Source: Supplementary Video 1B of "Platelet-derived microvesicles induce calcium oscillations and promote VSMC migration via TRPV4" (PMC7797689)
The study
The authors study neointimal growth after balloon injury of rat carotid arteries. They test whether platelet-derived microvesicles (PMVs), released by platelets activated with collagen I, affect the migration of vascular smooth muscle cells (VSMCs) and their calcium signalling.

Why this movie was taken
It is part of the single-cell migration test in culture. Primary VSMCs from the thoracic aorta of male Sprague Dawley rats, sparsely plated, are filmed with PMVs added; the companion movie, 1A, shows cells in DMEM without PMVs as the control. It is a single greyscale panel that looks like transmitted light; no fluorescent marker is mentioned for this movie, and individual PMVs are not labelled. The printed clock runs from 00:01:04 to 24:00:46 (h:min:s) over 49 frames, about 30 min apart. The printed text also gives the interval, scene and beacon (position) numbers. No scale bar is shown, and the PMV dose in culture is not stated.

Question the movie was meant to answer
How do individual VSMCs move over about 24 h in the presence of PMVs, and does this differ from cells in DMEM alone?

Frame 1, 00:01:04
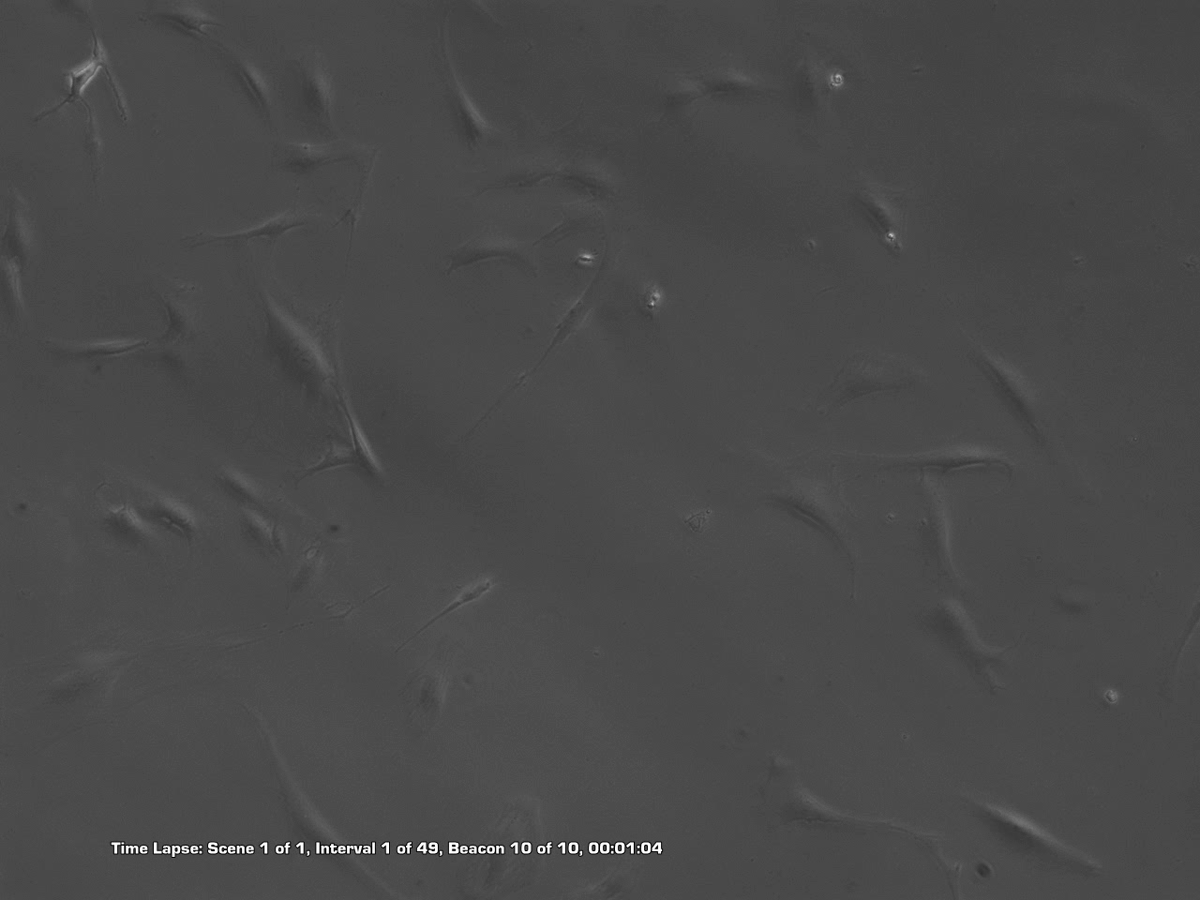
These primary aortic smooth muscle cells have left the contractile, layered setting of the vessel media. In culture, such cells usually shift toward a synthetic, motile state, the one that lets them enter the neointima after injury. To crawl, a VSMC pushes out an actin-driven protrusion, anchors it through integrin adhesions, then pulls its body forward with myosin and releases its tail. Calcium can tune this cycle through myosin light chain kinase and adhesion turnover. Activated platelets shed PMVs carrying membrane proteins, lipids and growth factors that could bind VSMCs or be taken up by them; the film asks whether cells in their presence travel differently from cells in DMEM alone.

At one minute on the clock, most cells are attached and spread thinly, as spindles or with several arms, and some trail processes longer than the cell body. Their long axes point in many directions, so the population shares no obvious heading. Wide free gaps leave room to migrate, although several cells already touch neighbours, which could steer them. A few small, round, refractile bodies may be mitotic, loosely attached or dying cells, or debris. PMVs cannot be identified here, and a single frame shows shape, not speed, so this serves as the starting point.

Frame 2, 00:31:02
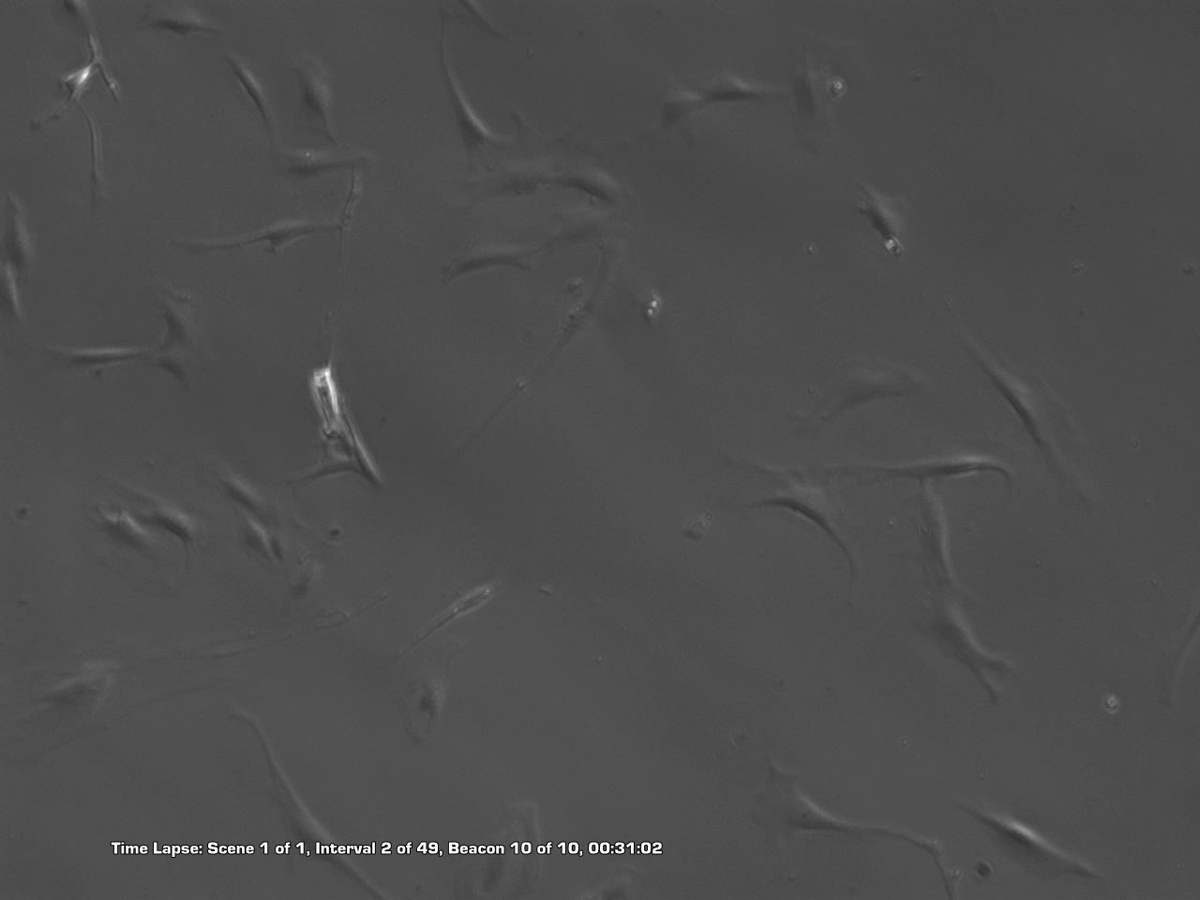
One VSMC has contracted sharply while most of its neighbours hardly moved. Half an hour ago it lay broad and flat against a neighbour. It has now withdrawn its far end and gathered into a thick, refractile body beside that neighbour, which has kept its spindle shape. A fine strand still runs from the gathered body toward cells farther off. A faint process already lay along that path, so the strand may be a neighbour's process rather than a retraction fibre.

Such a collapse probably means that adhesions on one side let go while myosin tension shortened the body. Calcium or Rho-kinase signalling could drive it, but neither is visible here. Tail release during migration, rounding before mitosis and early detachment or death all remain possible; respreading, division or blebbing would separate them.

Elsewhere, cells make only small changes in shape, with no shared heading. One contracting cell does not show a response to PMVs.

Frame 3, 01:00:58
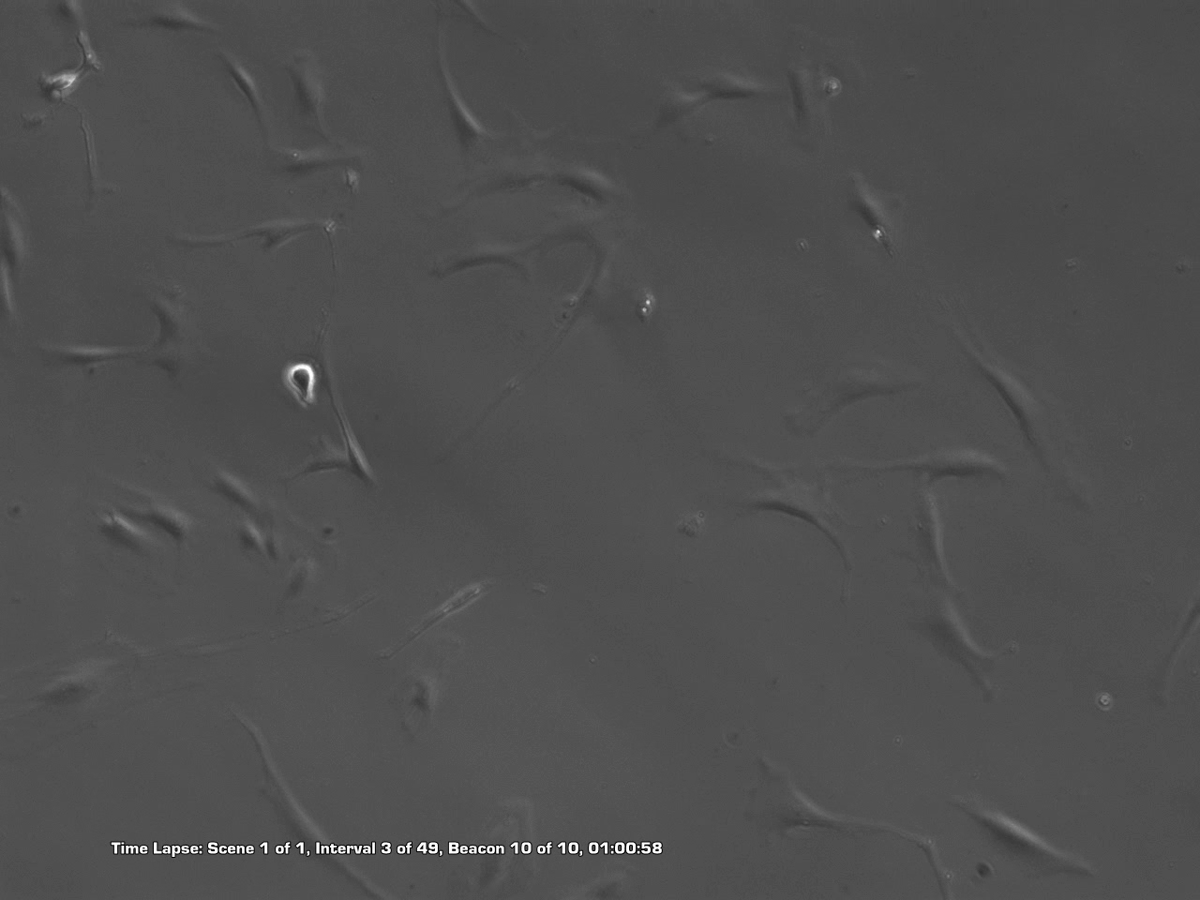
The contracting VSMC has now lost most of its spread contact area. It has pulled into a compact, refractile teardrop, clear of the neighbour it lay against, while that neighbour keeps its spindle shape. Loss of adhesion on all sides makes simple tail release less likely. Rounding before mitosis, or detachment and death, fit better. Both combine adhesion disassembly with cortical actomyosin tension, and no cleavage furrow or clear blebbing yet separates them.

The fine strand persists and now appears continuous with the spindle neighbour, which supports its being that cell's process. Farther along it, the thicker stretch between the two cells above has gone, leaving small refractile clumps at their ends, probably a process that retracted or broke.

A second VSMC, in the upper-left corner, was already thick and refractile at the start. It has lost one long side arm while a longer process stays in place, so it is probably releasing adhesions on that side. Most other cells barely change beyond a slight shift of the whole field, so shape change so far outweighs travel.

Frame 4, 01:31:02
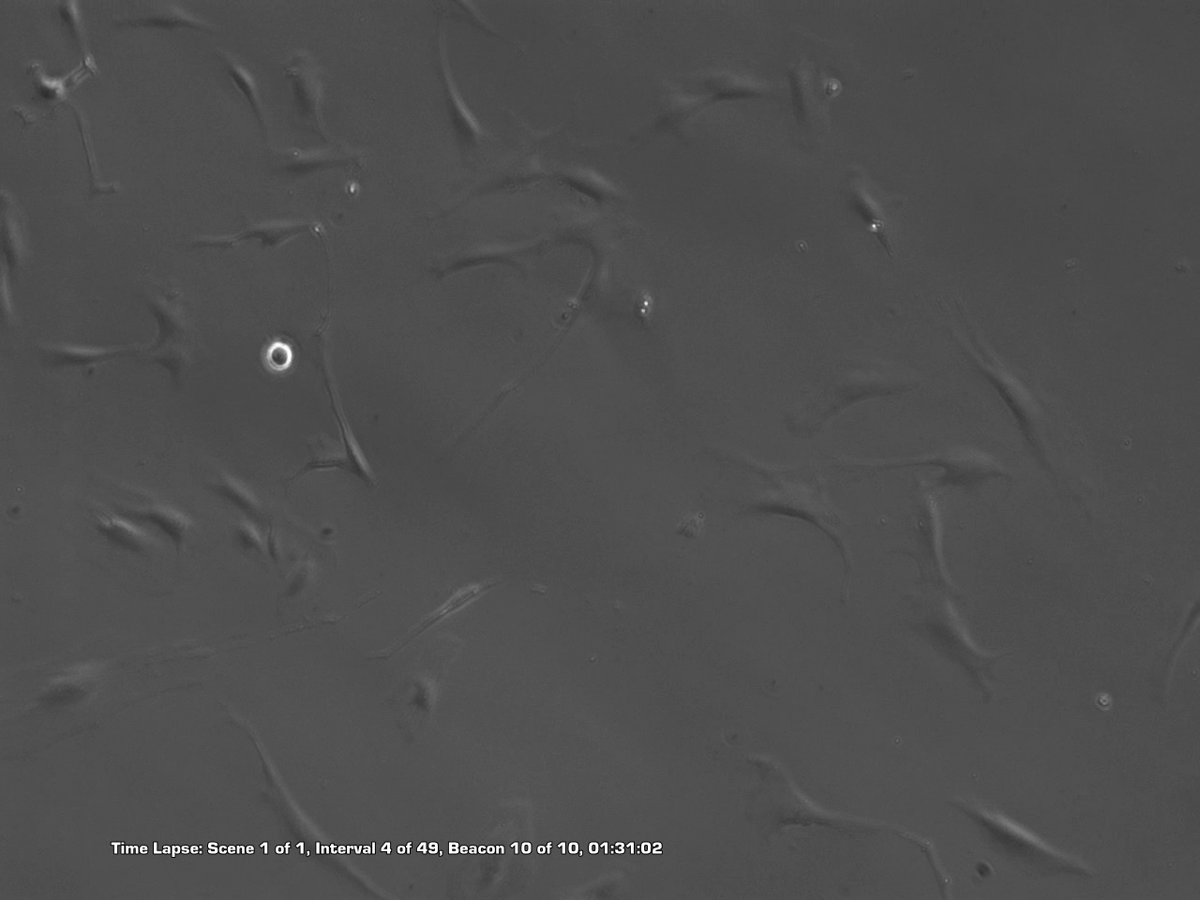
The contracting VSMC has completed its rounding. The teardrop's tail is gone, and the cell is now a smooth, highly refractile sphere, a little farther from its spindle neighbour. A round shape suggests that cortical actomyosin tension now acts evenly, with few adhesions pulling on the cell. Its smooth outline, without obvious blebs, leans toward mitotic rounding, though a detaching cell can look the same. If it is mitotic, cleavage would probably follow within the next frame or two; the short displacement is more likely loose attachment than crawling.

The VSMC above has shortened, its far tip and its refractile end both drawing in. The fine strand bends with that end, so it probably joins this cell as well as the spindle neighbour, with too little tension to straighten it.

The upper-left VSMC is less refractile, and its body has begun to shift away from the side where it lost an arm, while its long process stays anchored behind. This looks like the start of crawling. Elsewhere the cells make little net progress.

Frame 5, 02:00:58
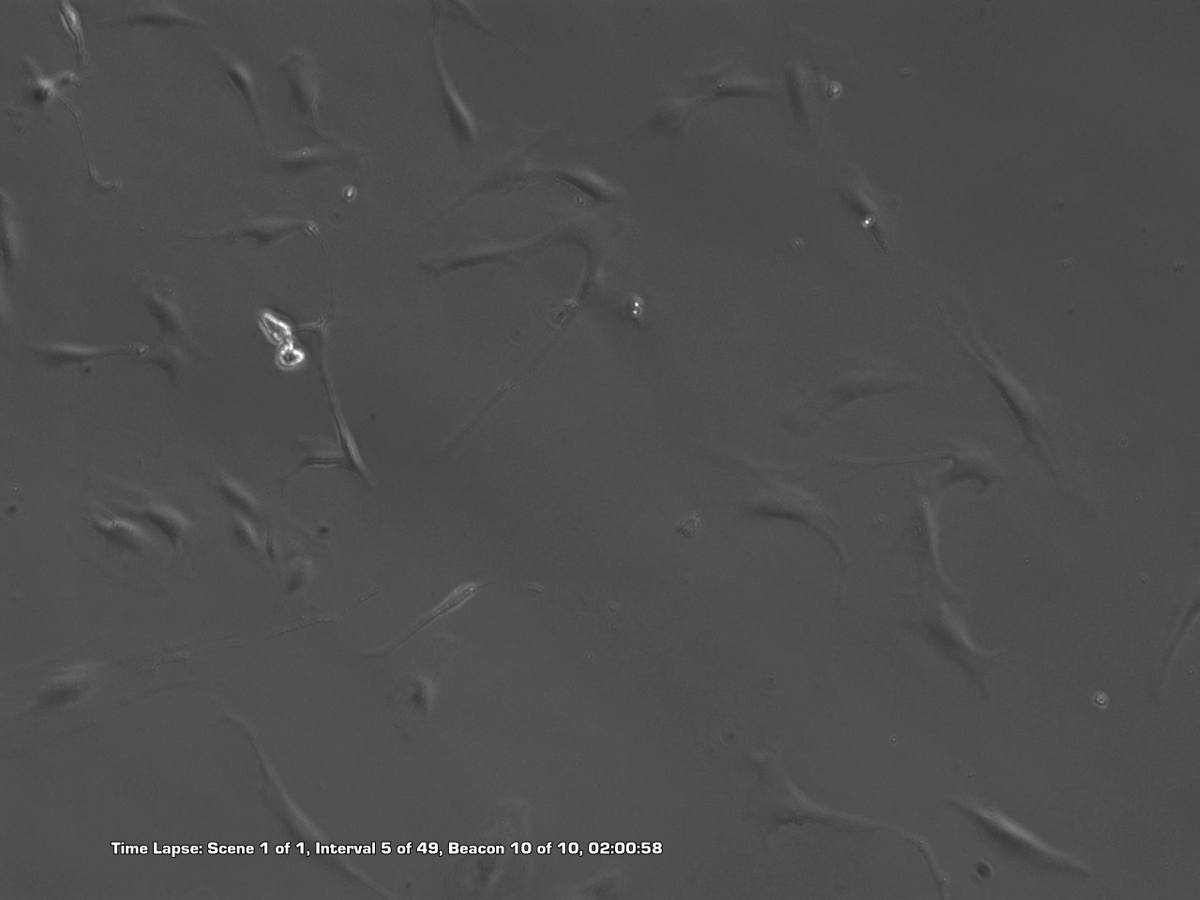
The rounded VSMC has most likely divided. Where one smooth sphere stood, two refractile bodies of roughly similar size now sit joined at a narrow waist, as expected when a contractile ring of actin and myosin II pinches a cell in two after the chromosomes separate. Furrowing therefore fell within this half hour, about 1.5 h after the cell had begun to contract. One body is already elongated, probably starting to re-form adhesions; the other stays compact with an uneven outline. Blebbing is common late in cytokinesis, but death by fragmentation is not excluded until both daughters flatten.

The spindle neighbour's upper end now has a short side process reaching the pair. It could be the neighbour's protrusion or a daughter's new attachment. The fine strand toward the cell above is fainter, so that link may be thinning.

Other VSMCs adjust their arms but barely travel. One division so early cannot be credited to PMVs, since this cell was probably already committed to mitosis.

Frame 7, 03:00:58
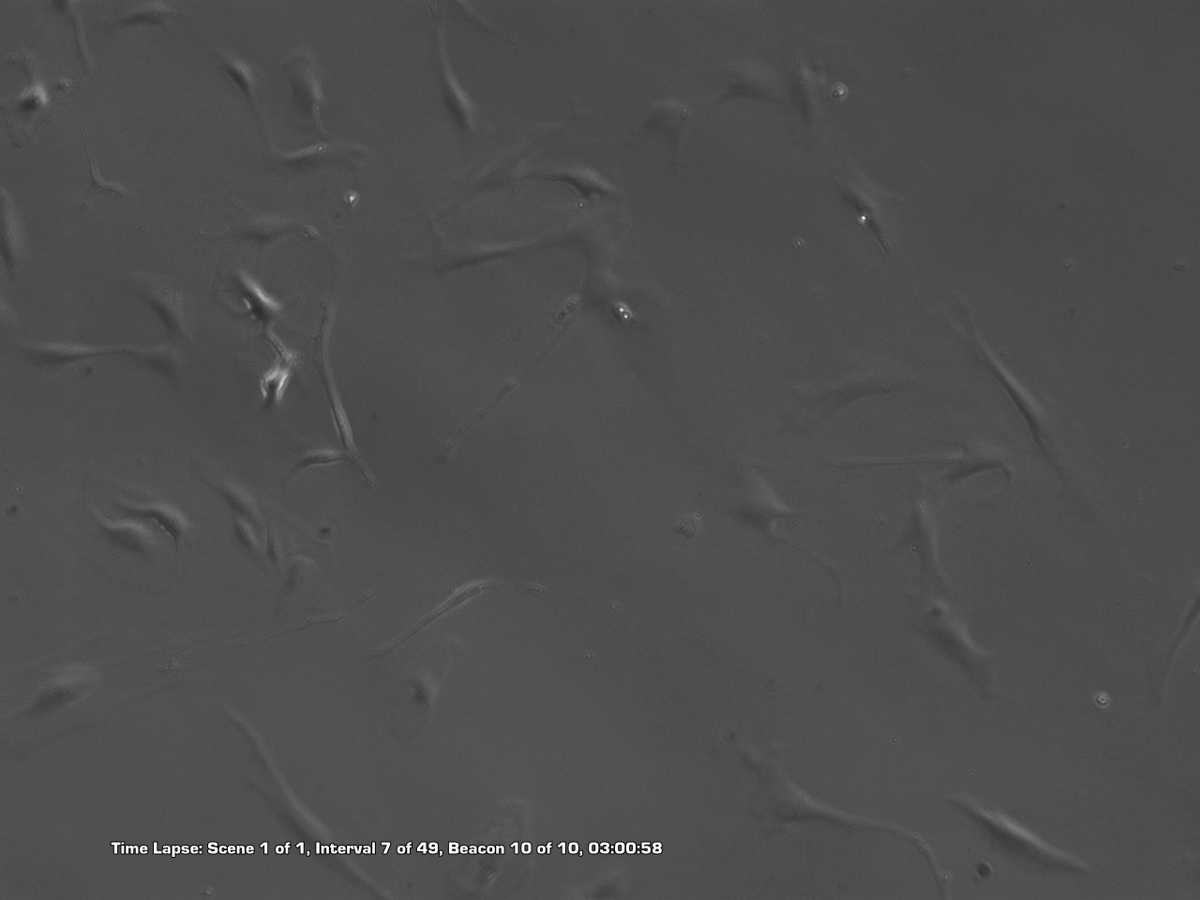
The division now looks real: both daughters are regaining substrate contact and pulling apart, so fragmentation and death become unlikely. Within half an hour of the pinched pair, the upper daughter had lost its bright rim and flattened into an arm-bearing body, while the lower one pushed out a short foot. By three hours they lie farther apart but remain linked by a drawn-out strand, probably the intercellular bridge plus stretched cortex. Re-forming adhesions and opposing protrusions would provide the traction that helps thin such a bridge before abscission, which has not visibly occurred.

The spindle neighbour's thick side process was gone at 02:30, yet by 03:00 a much finer line joins its upper end to the upper daughter. The contact was therefore either re-made or never fully lost.

Elsewhere, a curved VSMC right of centre has gathered into a compact, angular body with a thin tail, consistent with rear retraction. Near the top, two bodies have drawn apart as the material between them thinned. The upper-left VSMC keeps crawling away from its long process, which is being drawn out thin. Headings remain unshared, and most cells have still barely travelled.

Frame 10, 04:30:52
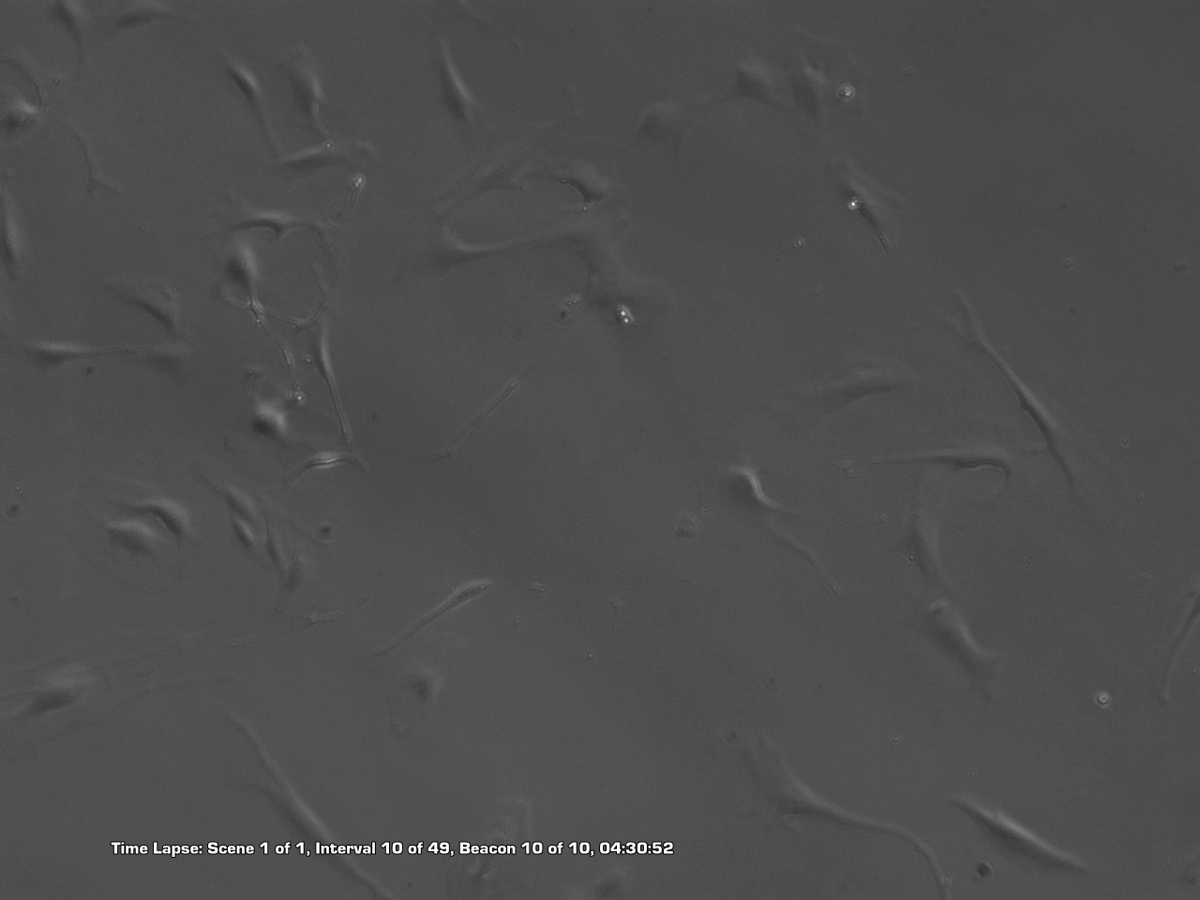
The spindle neighbour has begun to crawl. Since about three hours its thick body has slid up its own leading process by nearly half the cell's length, away from the small curved cell at its base, and its lower end has drawn out into a thin tail. Myosin contraction pulling the body toward front adhesions would explain this.

The two daughters are completing the return from mitosis to the flat, adherent state. Both have lost most of their bright refractile edges, and the upper one shows a thin curved margin, probably a spreading lamella. They have moved a little farther apart, and the strand between them has thinned into a beaded thread with small refractile clumps. Such beads are expected as a stretched tube of membrane empties its cytoplasm, but whether abscission has severed the bridge is not resolved. The fine line from the upper daughter to the spindle has thickened into a curved process, though which cell built it is unclear.

Right of centre, the VSMC with the thin tail has gathered further and shifted slightly away from its tail tip, while the tail has straightened. This suggests myosin tension against a still-anchored rear, though early mitotic rounding is possible. The upper-left VSMC has also moved on, leaving a gap between its body and the long process it had trailed. Most other cells barely travel.

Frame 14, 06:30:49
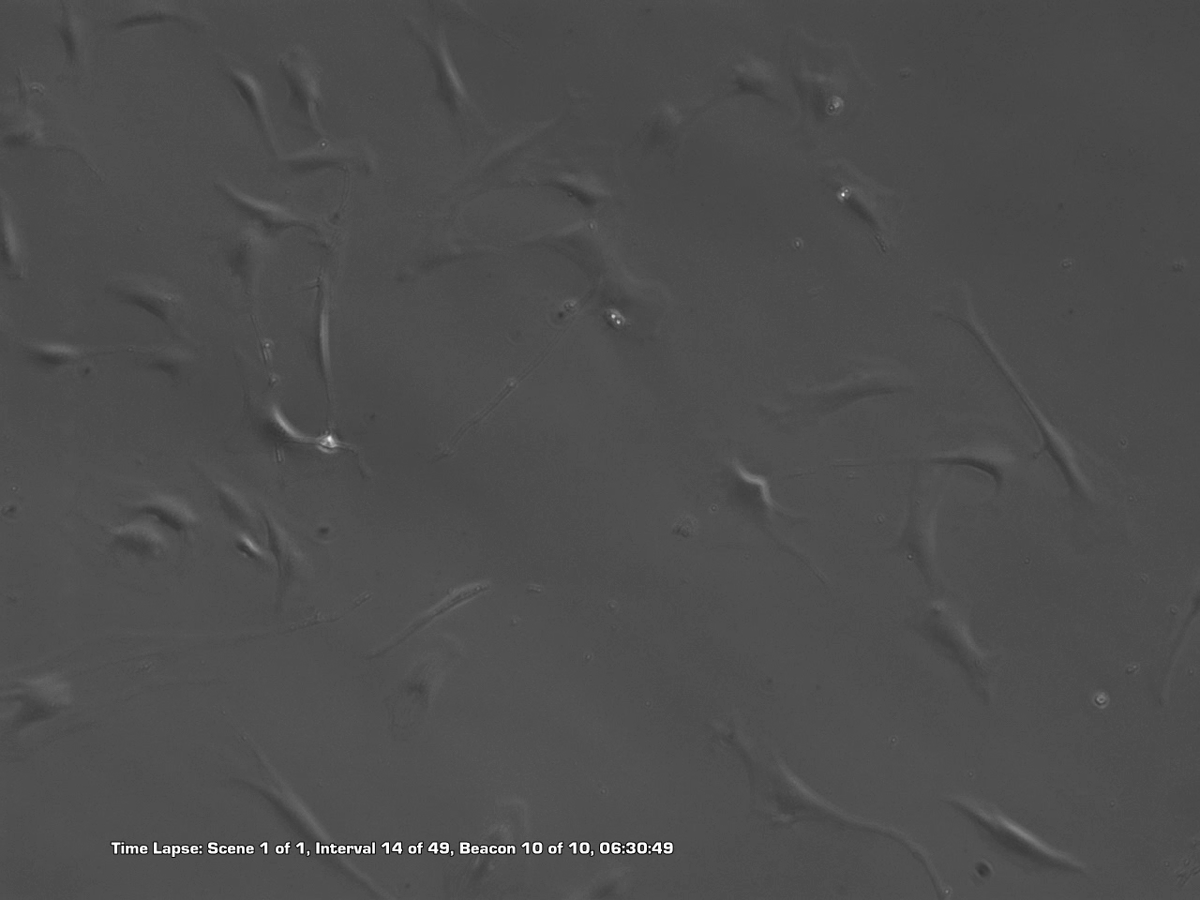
Tension between touching VSMCs is now reshaping the dividing cell's neighbourhood. By 05:30 the small curved VSMC below the spindle cell had been drawn up into a refractile peak at the spindle's lower tip, while the spindle swung straighter and its body paused. Myosin contraction transmitted through the contact would explain this, though whether the spindle pulled or the curved cell contracted by itself is unclear. The peak then became compact, and by 06:30 one of its arms had largely withdrawn.

The lower daughter has lengthened into a taut arc that reaches this peak, so it has regained a polarized shape, probably guided by that contact. Its sister has flattened, and the curved process linking that sister to the spindle collapsed after 05:30 into a barely visible straight thread that ends on a short spur of the spindle. A thread pulled straight is probably under tension. The beaded remnant now lies mainly near the lower daughter; abscission is still unresolved.

The tailed VSMC right of centre stays anchored and has not rounded, which weakens the mitotic reading. Most other cells adjust arms without travelling far, so contact, rather than any shared cue, best fits the local movement.

